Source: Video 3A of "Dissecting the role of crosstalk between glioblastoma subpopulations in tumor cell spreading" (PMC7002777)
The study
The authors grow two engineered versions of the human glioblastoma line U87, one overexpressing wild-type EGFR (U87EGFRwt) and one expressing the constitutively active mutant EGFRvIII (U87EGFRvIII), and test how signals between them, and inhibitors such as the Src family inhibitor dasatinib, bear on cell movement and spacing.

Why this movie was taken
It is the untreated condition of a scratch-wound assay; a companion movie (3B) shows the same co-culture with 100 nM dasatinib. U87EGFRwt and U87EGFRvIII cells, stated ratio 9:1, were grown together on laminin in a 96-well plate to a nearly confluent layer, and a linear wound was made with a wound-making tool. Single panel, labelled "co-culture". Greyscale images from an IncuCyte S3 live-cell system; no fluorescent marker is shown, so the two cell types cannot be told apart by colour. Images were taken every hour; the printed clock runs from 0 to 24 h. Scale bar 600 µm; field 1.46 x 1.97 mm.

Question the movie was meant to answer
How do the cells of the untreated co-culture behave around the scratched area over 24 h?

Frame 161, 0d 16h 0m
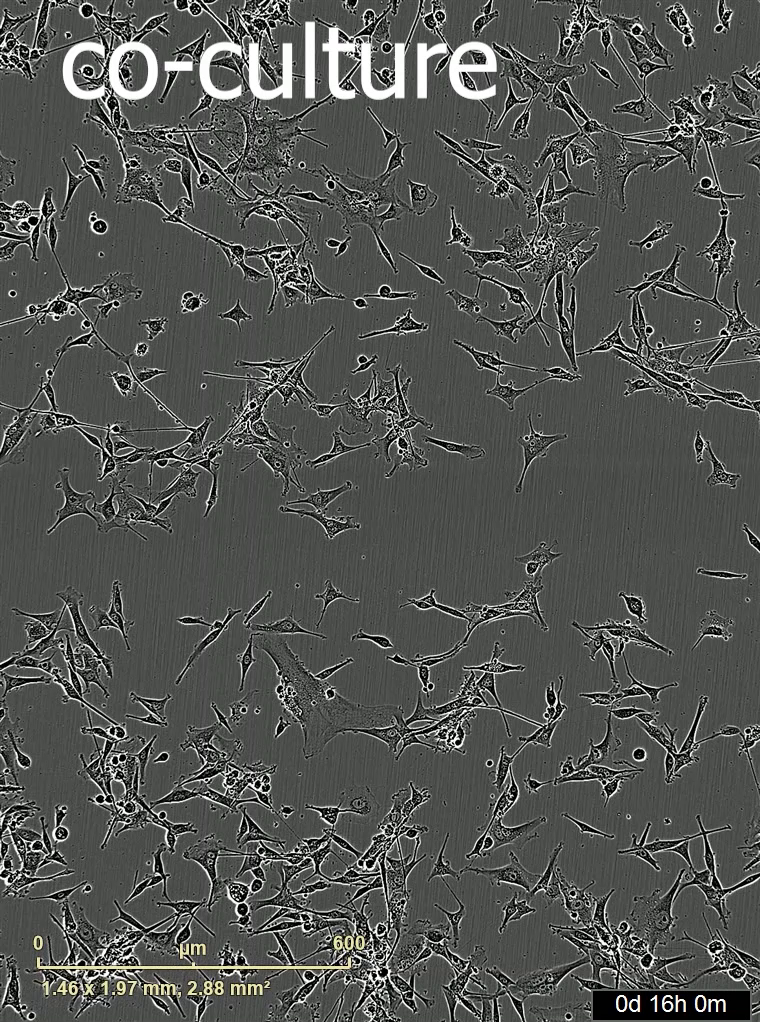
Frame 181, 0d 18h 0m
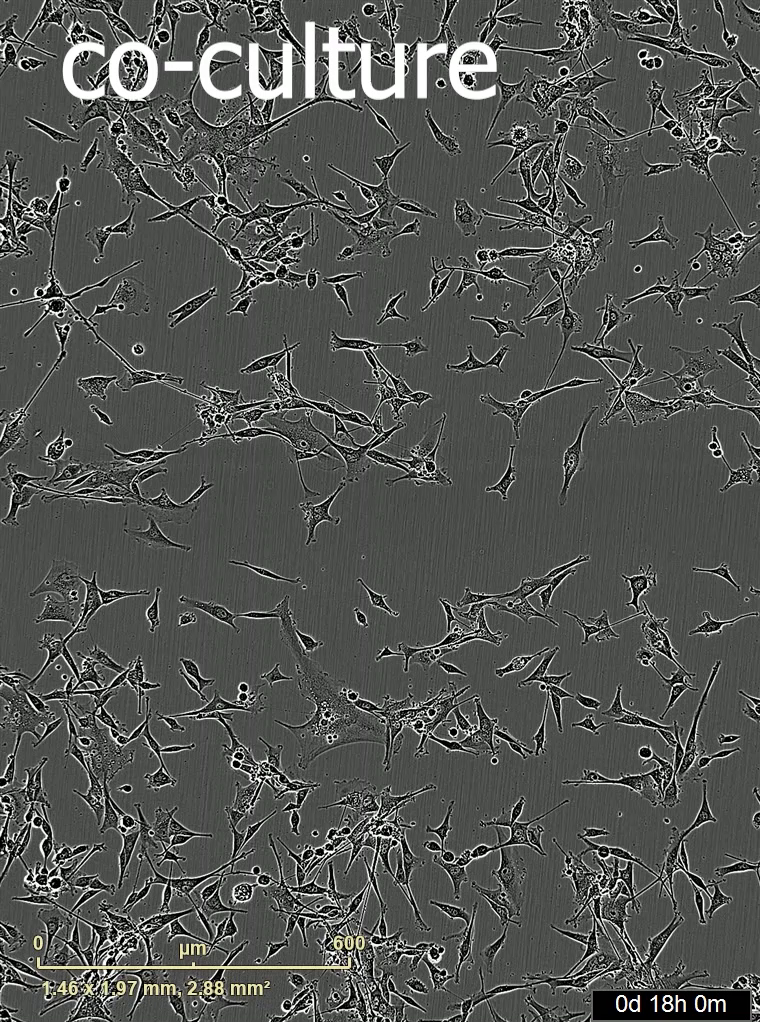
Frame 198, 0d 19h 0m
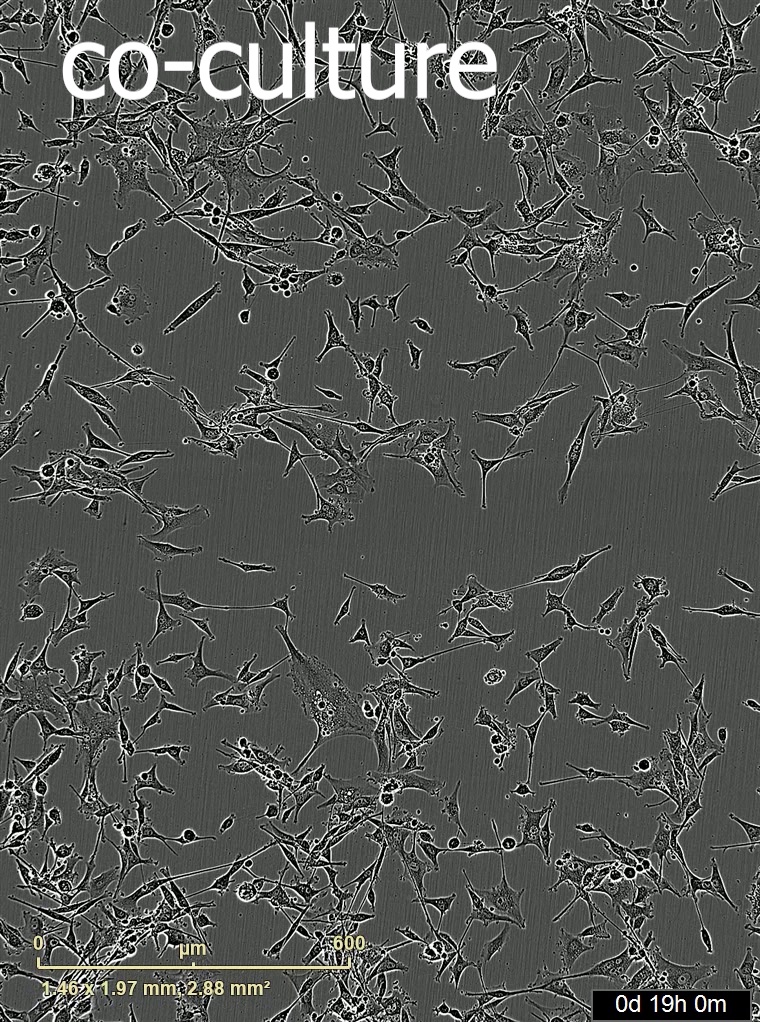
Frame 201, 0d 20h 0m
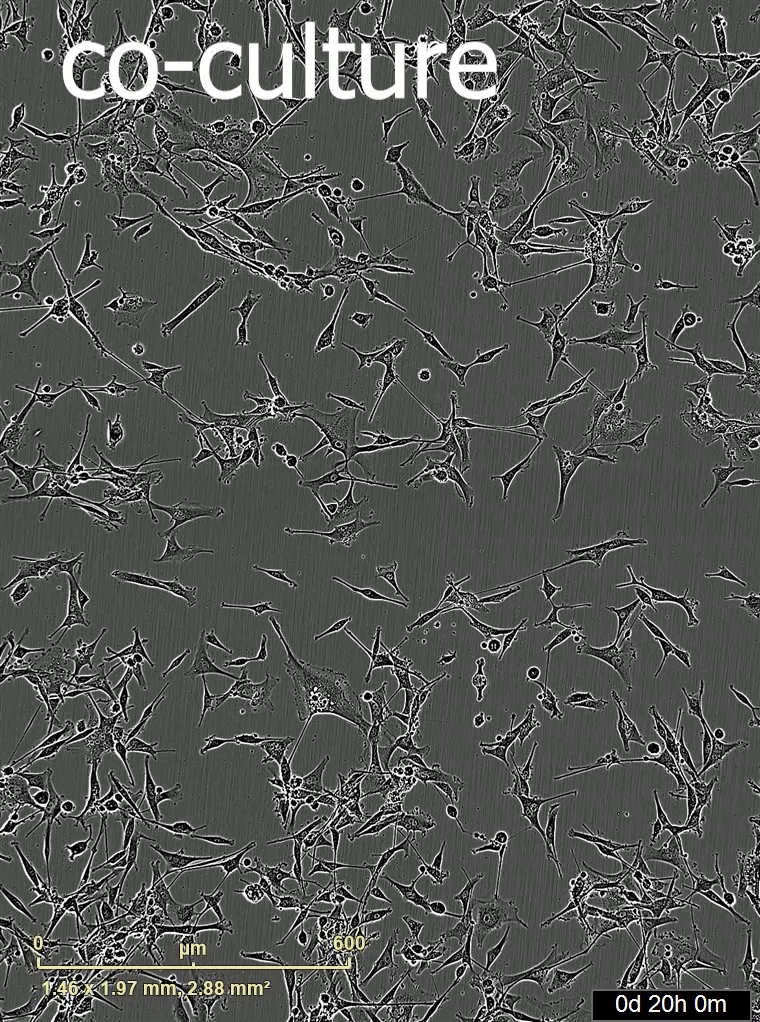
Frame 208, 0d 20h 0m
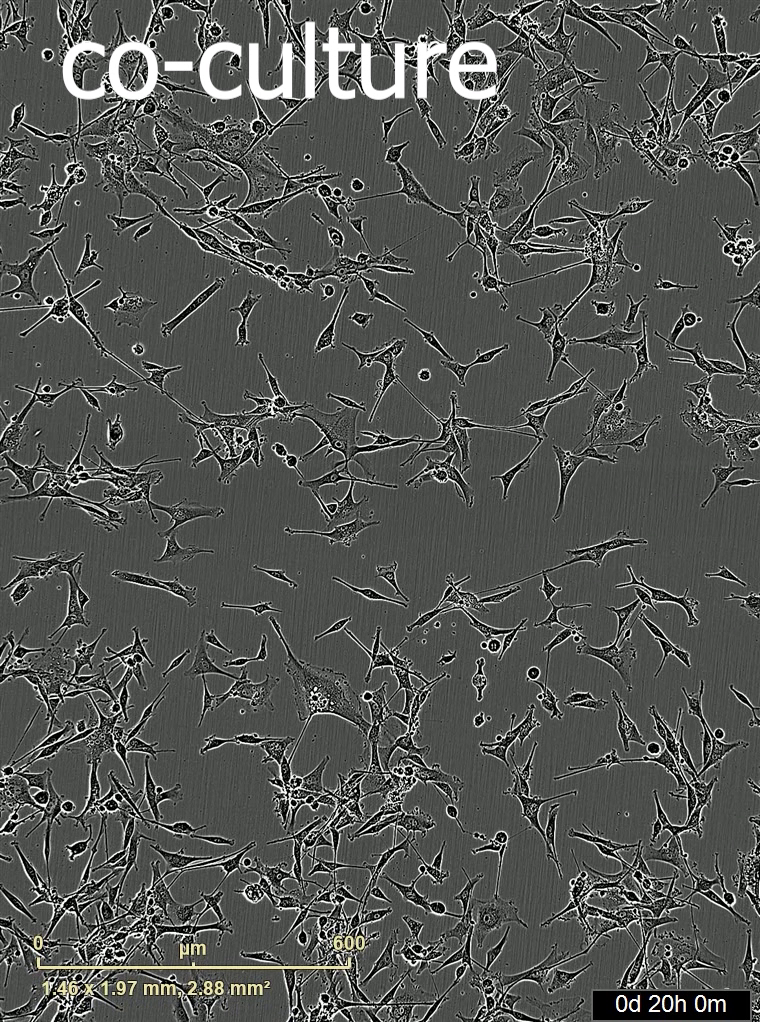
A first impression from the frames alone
A long beaded intercellular cable persists for about nine hours. Seen: a thin, straight, diagonal cable with small swellings joins the same two regions in every hourly image from 15 to 24 h, spanning about 200-350 µm. The attached cells change shape and the wound-side strand reorganises around it. This contrasts with the notes' emphasis on transient links. Known: glioblastoma cells can form long, persistent tumour microtubes and thinner nanotubes. Inference: it may be such a process, a chain of very elongated cells, or a retraction fibre under tension; phase-type contrast cannot show membrane continuity.

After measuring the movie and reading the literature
A long cell-to-cell strand lasts for hours
In one dish of human brain-tumour cells, the upper half of a thin beaded strand up to about 350 µm long stayed in place for about seven hours, while its far half changed from hour to hour, so it was not one unbroken nine-hour cable.

The first reader saw a thin beaded cable joining an upper cell group to the strand nearest the wound from 15 to 24 h. What cannot be tested comes first: with hourly images and no marker, nothing here can show that the cable is one membrane tube. The one test of lasting identity that could be run went against the cable as a whole.

The movie has 25 different images, each repeated. A diagonal line is visible in all ten from 15 h on. It spans 312-347 µm until 21 h and 211 µm at 24 h. Tracing alone is weak, since 2-16% of random pairs traced as well.

I took the path at 18 h and sought it in every other image, against random placements that also lay on a line at 18 h. The upper half held 0.97 or more from 15 to 22 h; only 2 of 547 placements did so. Over the full 15-24 h, 44 of 547 matched its worst hour. The lower half was ordinary: 270 of 387 did as well. The strand was chosen because it persists, so these are descriptions. Hour by hour, the upper half passes 0.05 at 7 of 9 steps and the lower at 2 of 9; none survives correction for nine tests.

The upper part hardly moves, while the lower part swings by about 77 µm. Close views show the upper part tapering from a cell body, bodies on the line at 15 and 17-19 h, a cell body in line at 21 h, and a splayed fan at 23-24 h whose contact with the strand is unclear.

My reading, at about 0.65 and for this one strand, is a long process of one cell whose far end is relayed through a second process and other cells. That it is one process, pinned, or under tension is inferred.

A second long process lies in the field. The dasatinib movie shows one beaded link for four images; neither other movie shows a nine-hour link. An automatic census failed its control, so frequency and drug effect are unknown.

Figures 5, 6 and 9, the supplement text and the passages searched report wound width, confluence, spacing and signalling, not links. The nearest paper opened already shows glioblastoma microtubes with cells moving along them in hourly movies. U87 nanotubes are shorter and briefer, while microtubes exceed 500 µm and last hours to days. What remains is one modest example in another culture. Two-colour membrane labels and images every few minutes would settle it.

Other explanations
(1) One continuous cable or microtube joining both groups for 9 h: probability 0.1. For: a line in 10 of 10 images. Against: lower half ordinary (270 of 387 as good), cell body in line at 21 h, fan end at 23-24 h.
(2) Tunnelling nanotube: 0.03. Against: U87 nanotubes averaged 44 ± 27 µm (maximum 189 µm), lasted 88 ± 60 min, and had to be under 1 µm wide. A thin lower segment could be one at some hours.
(3) Passive retraction fibre: 0.1. For: straight, beaded, stationary upper part. Against: it tapers from a cell body and ends in a fan.
(4) Ordinary end-to-end spindle cells with no long process: 0.1. For: bodies on the line. Against: long stretches without a body at 16 and 20 h.
(5) Image artefact or repeated frames: 0.02. Against: the image changes every hour, and the lower part moves with its end.

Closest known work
Nearest, opened: PMC12916726: patient-derived glioblastoma neurospheres linked by tumour microtubes in bright field, imaged hourly for up to 120 h, with cells moving along them at 6.5 µm/h on average. Same: long links between cell groups and cells on the link. Differs: patient cells, with molecular and calcium evidence.
PMC10931022 (opened): U87 nanotubes, maximum 189 µm, 88 ± 60 min: same line family, shorter and briefer.
PMC7226329 (opened): review; microtubes 1-2 µm wide, over 500 µm, hours to days: covers this size and duration.
PMC9103681 (opened): long-lived microtubes between cell clusters in coated 2.5D patient-derived culture.
PMC12921552 (opened by keyword): same group's follow-up; no match for nanotube, microtube, protrusion, filopod or tether.
LEFT AS NEW: only one unlabelled example in U87 EGFRwt/EGFRvIII wound culture, with a stable near half and a changing far half.

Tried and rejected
Automatic detection of straight segments failed its positive control: it found the visible cable in only 5 of the 12 hours from 13 to 24 h, and in Video 3B its longest tracks lie in the overlaid text. No lifetime distribution or dasatinib comparison is claimed. Distance-transform width rejected as halo-inflated; flank width as filter-limited. Gap-free tracing rejected as sole evidence because random pairs often pass. Step-by-step p values do not survive correction for 9 steps, so the multi-hour comparison was added; it supports the upper half to 22 h and not the lower half. The anchor-travel print in a check crashed and is not used.

